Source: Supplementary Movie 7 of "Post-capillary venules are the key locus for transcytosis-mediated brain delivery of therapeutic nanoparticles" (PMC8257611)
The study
The authors inject liposome nanoparticles (about 135-140 nm) into the bloodstream of living mice. The liposomes carry antibodies against the transferrin receptor (clone RI7217). The authors image the somatosensory cortex through a cranial window to follow how different brain vessels handle the particles.

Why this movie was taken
To watch nanoparticles at the wall of two vessel types in real time. Red is the nanoparticles, labelled with Atto 550 in their lipid bilayer (RI7-L-A550). Green is FITC-dextran circulating in the blood, which marks the vessel lumen; yellow is overlap of red and green. Left panel: a capillary. Right panel: a venule (post-capillary level). Each panel has its own clock (min:s): the left runs from 00:00 to 29:20, about 20 s per frame, the right from 00:00 to 14:40, about 10 s per frame. Time since injection and mouse strain are not stated for this movie. Scale bars 5 µm. Circles drawn by the authors mark individual nanoparticles.

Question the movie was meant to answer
How do nanoparticles at the vessel wall behave over time, and does this differ between the capillary and the venule?

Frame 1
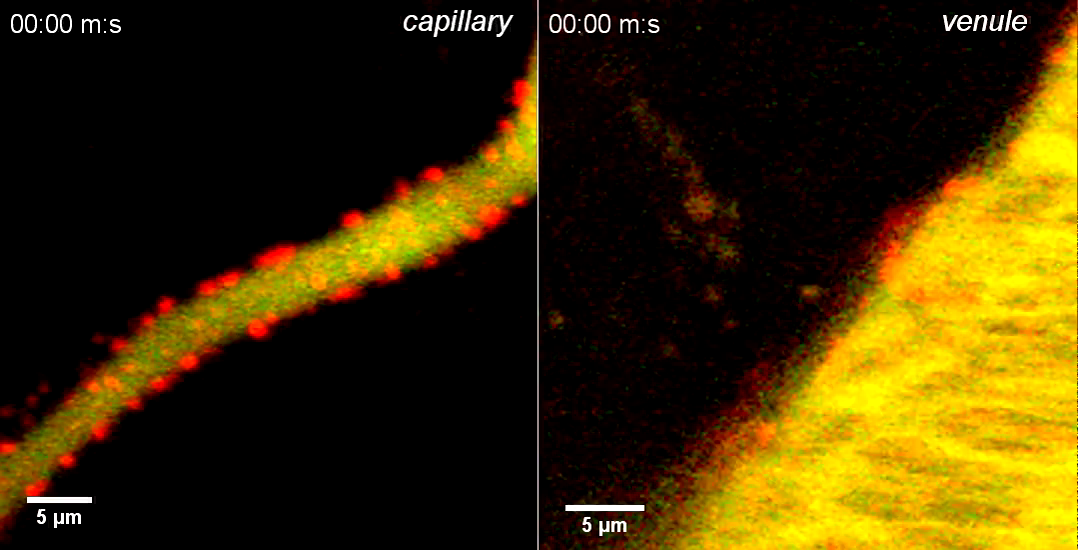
Brain endothelial cells, sealed by tight junctions, separate blood from parenchyma and carry transferrin receptors that normally take up iron-loaded transferrin through clathrin-coated pits. The RI7217 antibodies let liposomes bind these receptors from the blood side. From there a particle could stay attached, be internalised, be sent to lysosomes, or cross by transcytosis. Capillary and venular endothelium differ: from other work, capillaries have a tight basement membrane with little space behind it, whereas larger venules can have a perivascular space. The experiment asks whether wall-associated particles stay put, move or leave in each vessel type.

The capillary endothelium already holds many liposomes, seen as discrete Atto 550 puncta lining both edges of the dextran-filled lumen, so binding preceded this recording. Puncta over the lumen probably sit on the wall above or below the focal plane. In the venule, abundant liposomes still circulate with the dextran, and dark streaks in the lumen are probably passing blood cells that exclude both labels. Its wall shows a hazier Atto 550 rim with a few brighter patches. The endothelium is too thin here to tell bound from internalised particles. Faint spots outside both vessels have no clear origin; those near the venule carry signal in both channels, so autofluorescence is possible.

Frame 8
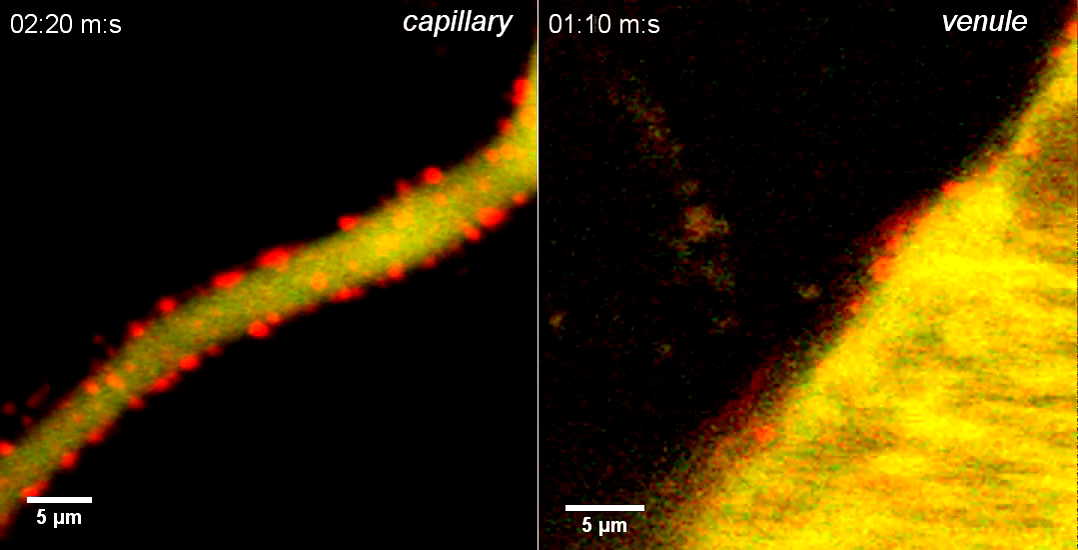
The capillary endothelium holds most of its liposomes in place over these 2 min 20 s. Most Atto 550 puncta keep their positions despite continuing flow, as expected for particles anchored by receptors or already enclosed in endosomes. A few on the upper wall shift by about a micrometre relative to steady neighbours, and two adjacent puncta there now look like one. Whole-vessel drift would not explain such local shifts. They could reflect endosome movement inside the endothelium or receptor-bound particles sliding along its surface, and the apparent merger may be only close approach, since these spots are diffraction-limited.

The venular wall also keeps its main Atto 550 patch at the slight bulge for 70 s, while dark, label-excluding shapes in the lumen change from frame to frame as blood cells pass. That persistence favours material held at the wall over circulating liposomes. No punctum can be followed from the venular wall into the parenchyma, so transcytosis is not shown here.

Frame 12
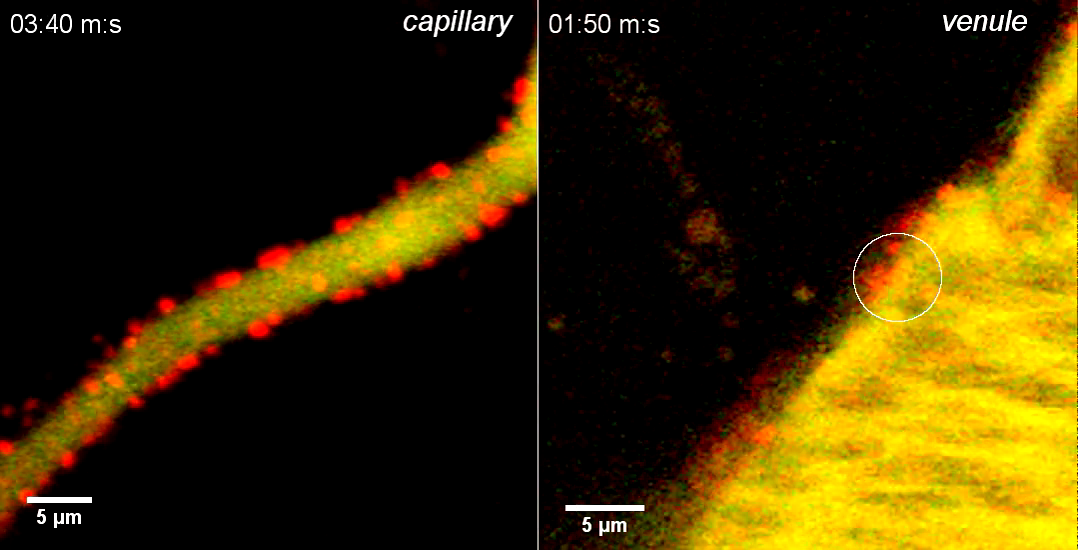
The venular wall gathers liposome-containing spots at the slight bulge, the site the authors now circle. Over these 40 s a separate Atto 550 spot at the dextran edge slides about 1.7 µm along the wall and joins the end of the resident patch by 01:40, while a neighbouring wall spot stays in place. Motion along the edge would suit an endosome moving within the endothelium or a receptor-bound particle sliding on its surface. The patch looks broader at 01:50, with signal reaching slightly farther outward. This probably reflects crowding of several particles plus a shift of the vessel edge in that frame, so passage across the wall is not established.

In the capillary, most puncta again hold position over 80 s. One on the upper wall shifts about half a micrometre along the vessel between 02:40 and 03:00, then stays, while close neighbours barely move. This stop-and-go pattern would suit a brief endosomal run or lateral slip of a receptor-bound particle; one small step cannot separate these. No capillary particle visibly departs into the parenchyma.

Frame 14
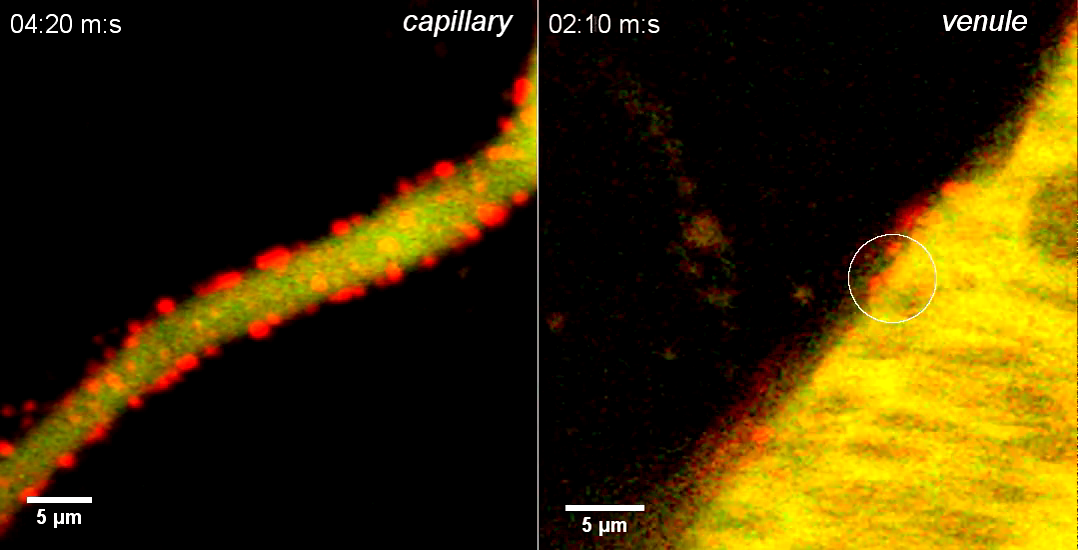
The venular endothelium keeps its liposomes at the wall, and the circled patch now resolves into two compact Atto 550 spots along the dextran edge, with a dimmer gap between them. The outward broadening noted at 01:50 has receded by 02:10, so it no longer supports outward movement. A shifting vessel edge or focal plane, or overlap with blurred luminal signal, explains it more simply. The two spots and the neighbouring patch along the wall persist while blood-cell shadows change beside them, consistent with receptor-bound or internalised particles. The authors' circle moves by only about a quarter of a micrometre, too little to indicate directed transport. Nothing is seen detaching into the surrounding tissue.

The capillary wall is essentially unchanged over 40 s: its puncta stay within a fraction of a micrometre of their positions, including the one that stepped earlier. That step was therefore not the start of sustained travel, and most particles remain tightly held on this timescale.

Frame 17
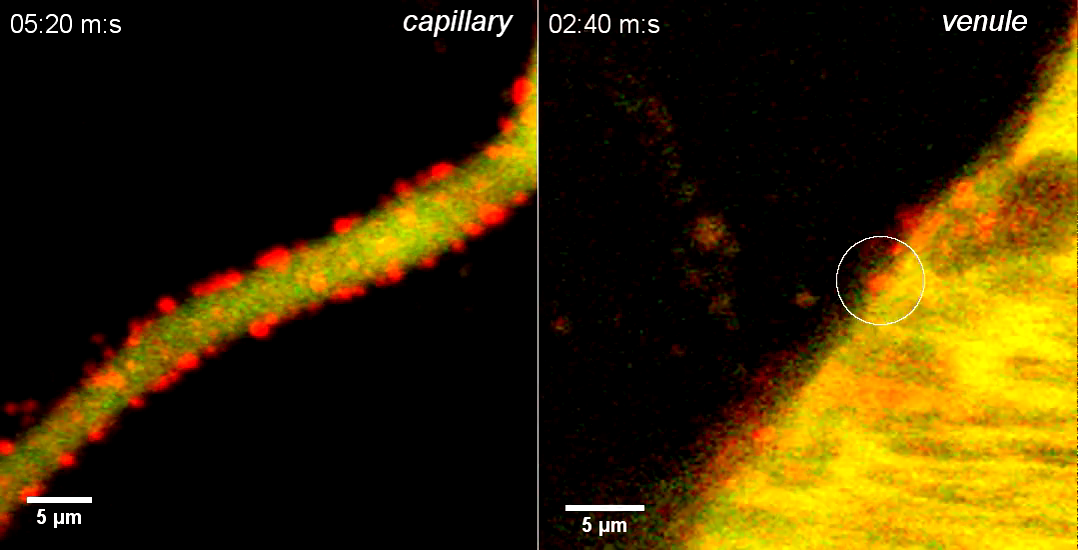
The venular endothelium keeps its liposomes at the wall, and the two spots resolved at 02:10 now look slightly more separate. The one nearer the centre of the circle becomes rounder and more compact while moving only a fraction of a micrometre, and the other stays beside the neighbouring wall patch. The circle shifts by about 0.7 µm, much more than the spot, so it seems to be re-centring on that particle rather than showing transport of this size. Internalised and surface-bound particles would both look like this, and none enters the parenchyma.

Inside the venule, a rounded body several micrometres wide that excludes dextran lingers and shifts slowly toward the wall, with Atto 550-rich specks around it by 02:40. If it is one cell, it is far slower than flowing blood and could be a leukocyte rolling or adhering; the specks may be liposomes on it or on nearby endothelium.

The capillary's particles remain essentially fixed for another minute, further supporting firm retention.

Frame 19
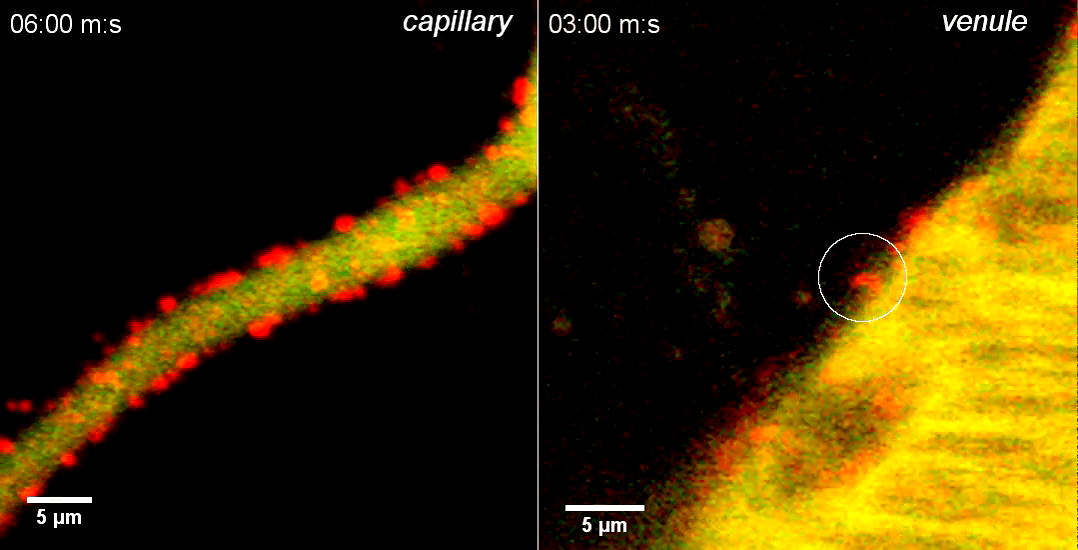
The venular wall now shows its first clear outward displacement of a liposome-containing spot. By 02:50 the circled signal has separated into two Atto 550 spots: one remains at the dextran edge and the other lies about 0.9 µm farther out, where it holds at 03:00 with less dextran overlap. The next spot along the wall barely moves, so drift of the whole field does not explain it. The displacement would fit an endosome carrying its liposome toward the abluminal side, as in transcytosis, but sliding along a tilted wall, or a second particle coming into focus, could look similar. The membrane is not labelled, so exit from the endothelium is unproven.

In the lumen, the earlier dextran-excluding body fades while another lies farther along the wall, bordered by Atto 550 and shifting roughly 2 µm in 10 s. Slow leukocytes are probable, though their identity is unmarked.

The capillary endothelium keeps nearly all its particles in place, with only submicrometre shifts over 40 s.

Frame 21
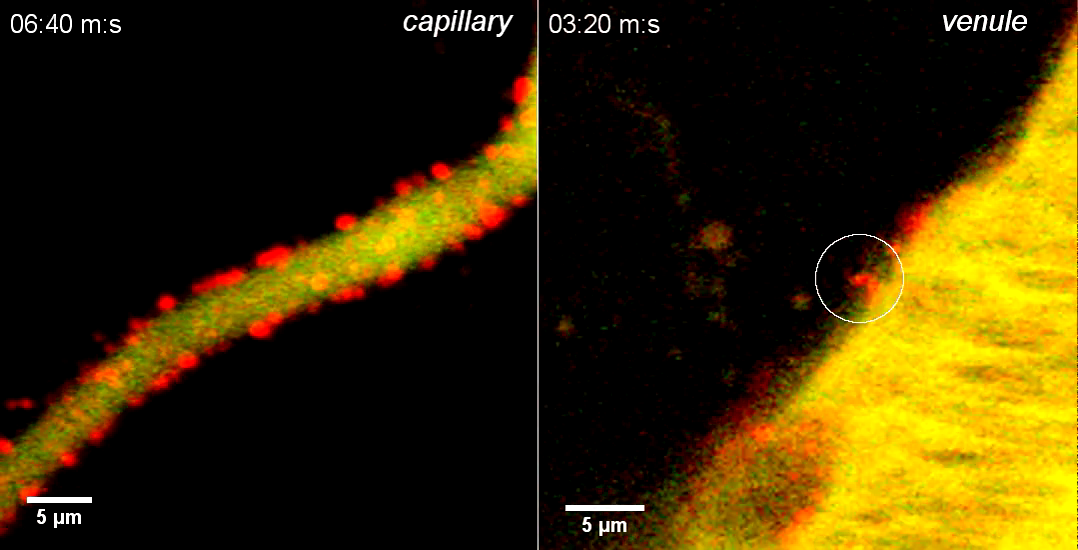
The venular endothelium still holds the circled liposome spot at its new outer position, 20 s after the outward step. Its partner stays at the dextran edge and looks like a short lumen-side extension of it, while neither shifts by more than a fraction of a micrometre. The outward displacement was therefore a step and pause, which would suit an endosome stopping within the wall or a particle held beneath it. No further progress toward the parenchyma is seen.

The dextran-excluding body travels about 5-6 µm along the venular wall in 20 s, roughly 3 µm per frame. That is somewhat faster than the mean neutrophil crawling speed of about 10 µm/min measured in muscle venules (PMC4007766) and far below free flow, so a wall-interacting leukocyte remains probable. Its Atto 550-rich rim and specks move with it, suggesting liposomes on or inside the cell; other recordings in this study show venular leukocytes carrying them. One bright speck stays in place as the cell passes and probably belongs to the endothelium.

The capillary keeps its particles essentially fixed.

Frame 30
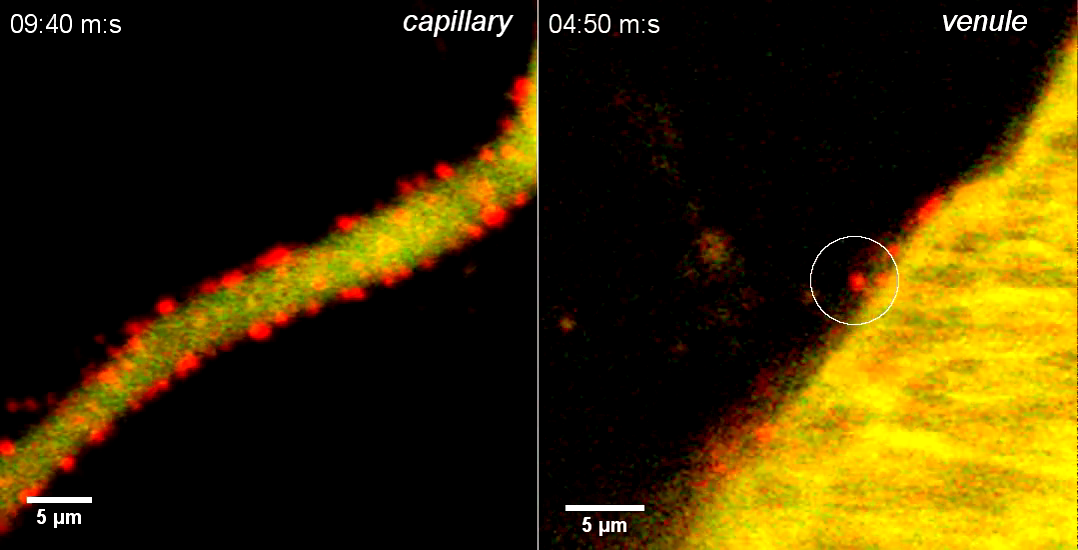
The venular wall lets the circled liposome spot move slightly farther out, then holds it. By 03:40 the Atto 550 spot steps about another 0.4 µm outward, and afterwards it hardly moves to 04:50. Its partner stays at the dextran edge and slides about 0.7 µm along it after 04:30, so the dark gap that opens between them by 04:50 comes mainly from the partner, with changing resolution adding to the bridge that comes and goes. The bright wall patch beyond them also creeps about 1 µm along the vessel, away from the circled spot. Motion along the wall is thus common here, while a stable spot beyond the lumen edge favours a particle deep in the wall or just beneath it; an obliquely cut wall remains possible.

The probable leukocyte moves on and has left the field by 03:50. A speck it passed remains, strengthening its assignment to the endothelium.

In the capillary, an elongated upper-wall cluster resolves into separate puncta through submicrometre rearrangement along the vessel, while the other particles stay fixed and none leaves the wall.

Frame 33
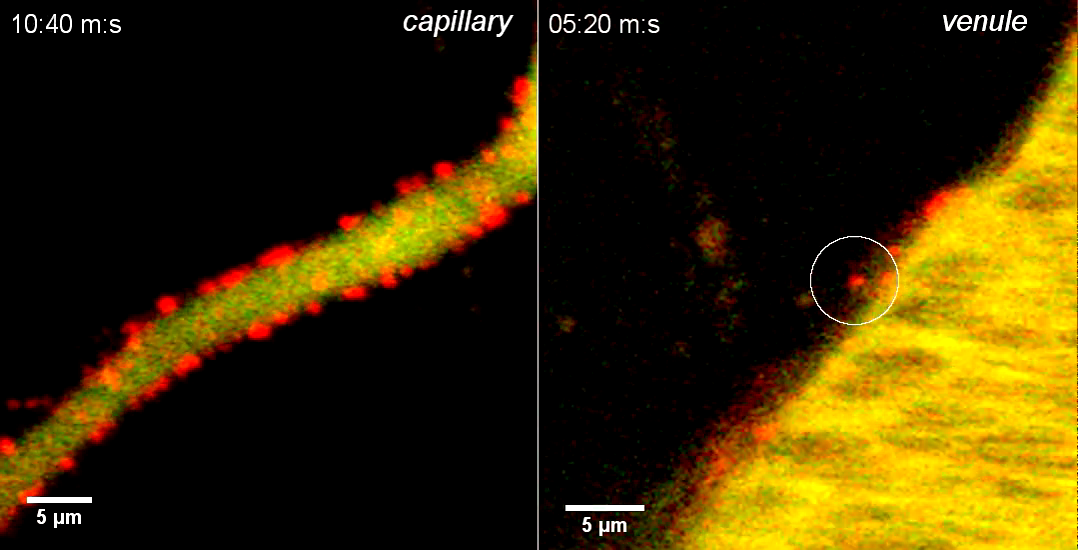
The venular endothelium holds the circled liposome spot where it was, so its last small outward step at 03:40 has been followed by more than a minute and a half of pause. Over these 30 s the circled Atto 550 spot stays within a fraction of a micrometre, beyond the dextran edge. Its partner remains at that edge in every frame, supporting the reading of two particles rather than one stretched spot. A stalled endosome, receptor-held retention within the wall, or trapping in the basement membrane or a narrow perivascular space would all fit; continuous transport into the parenchyma would not. Blood-cell shadows beside the wall change from frame to frame, so flow continues without dislodging either particle.

A diffuse spot in the tissue shifts about 0.7 µm by 05:00 while the circled spot does not. It is therefore a poor drift reference, which weakens my earlier comparisons with tissue spots.

The capillary keeps its particles at the wall. Some neighbouring upper-wall puncta blend together, probably through submicrometre shifts or limited resolution rather than fusion.

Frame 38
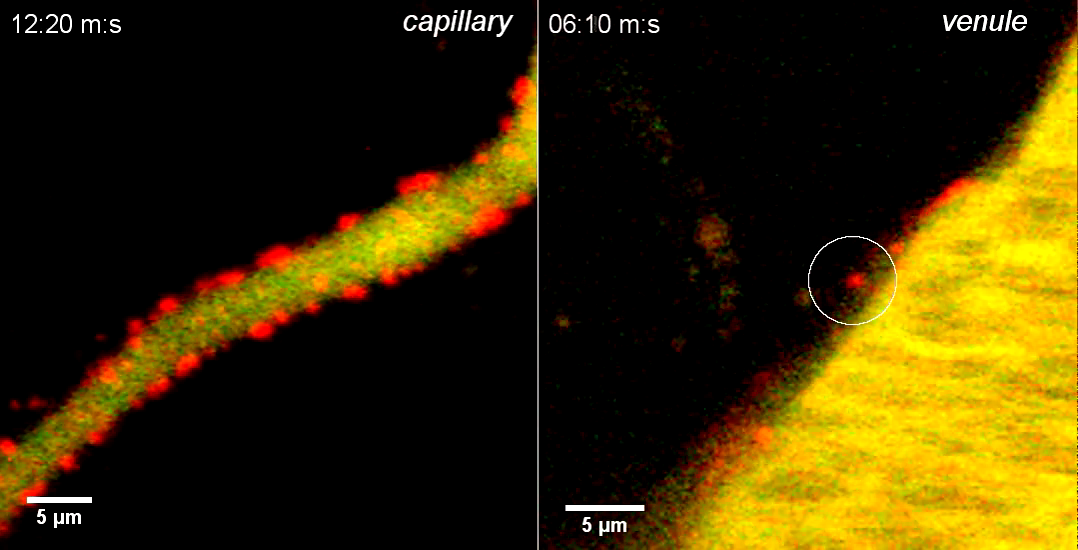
The capillary endothelium is now moving at least one liposome-containing spot along its length. An upper-wall Atto 550 punctum creeps about 1.5 µm toward its neighbour in small steps over 100 s, until by 12:20 the two form one broad cluster. Most other puncta on both walls hold position, so vessel drift does not explain it. The average of roughly 15 nm per second is far below typical motor-driven vesicle runs known from other work. It would suit an endosome that mostly pauses, or lateral creep of a receptor-bound particle. Convergence may reflect gathering in shared endosomes, but fusion is not resolved. The motion stays within the wall, so retention here does not mean complete immobility.

The venular wall keeps the circled liposome spot just beyond the dextran edge, extending its pause to about two and a half minutes. Its partner at that edge becomes indistinct by 06:00, so its fate is uncertain: it could have moved out of focus, been obscured by luminal signal, or left. The circled spot shows no accompanying outward step.

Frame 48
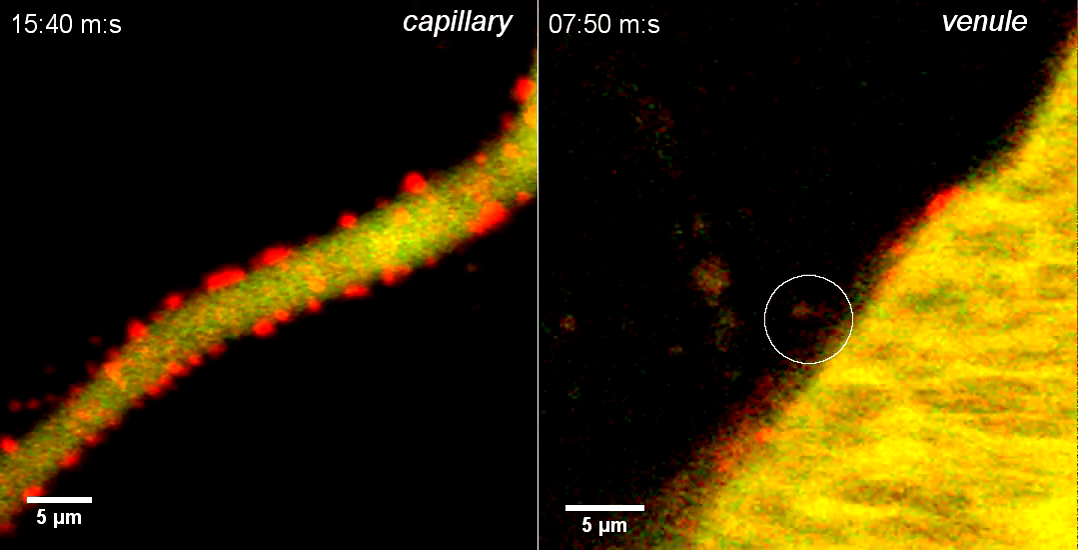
The venular wall releases its circled liposome spot from a pause of more than three minutes, and the spot travels mainly along the vessel, with a smaller outward part. It is steady until 07:00, then by 07:40 lies about 2.4 µm from its resting place, stretched in the direction of travel, and its distance from the dextran edge has grown from about 1.4 to 2.1 µm. Most of this takes 30 s, at roughly 75 nm per second. In another recording of this study, a liposome released outside a venule by laser injury drifted at a similar net rate, whereas those beside a capillary stayed put. Movement within the perivascular space is therefore more plausible, though carriage by a perivascular cell, or an endosome travelling along the endothelium, still fits.

By 07:50 the bright spot is no longer distinct. The authors' circle has advanced, but the faint spot within it carries both channels and matches one already present beside the particle, so I cannot confirm the particle is there. It may have dimmed, left focus or merged with that signal.

The capillary retains its particles: an elongated upper-wall cluster becomes more compact and another narrows, probably through local rearrangement, with no visible departure into the parenchyma.

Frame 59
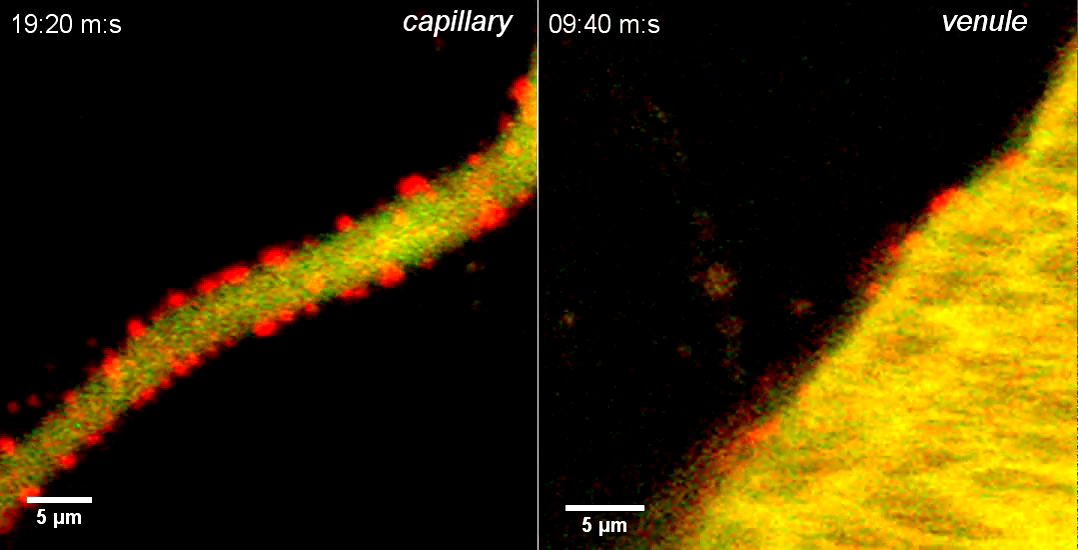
The capillary endothelium shows that liposomes in one of its clusters remain separate and can move both ways along the wall. An elongated upper-wall Atto 550 cluster, not the pair that converged at 12:20, splits, with one punctum about 2 µm from its neighbour by 18:00, then closes again by 19:20. Most other puncta keep their places, so vessel drift is an unlikely cause. The separation argues against fusion of these spots, whereas the converged pair stays as one compact spot. Reversal without net progress would suit endosomes shuttling within the cell or receptor-bound particles sliding along the surface. None visibly leaves the wall.

In the venule, the released particle is no longer identifiable, and the authors drop the circle after 07:50. The faint spot left there stays essentially fixed through 09:40 with signal in both channels, so it is probably pre-existing tissue signal. A faint streak in Atto 550 alone appears beside it at 08:30 for one frame, too brief to identify. The particle's fate, whether deeper entry, loss of focus or dimming, is therefore unknown. At the dextran edge, another Atto 550 spot slides about 1.3 µm along the wall between 08:20 and 09:00 and then stays through 09:30, so the endothelium is moving material along the same stretch.

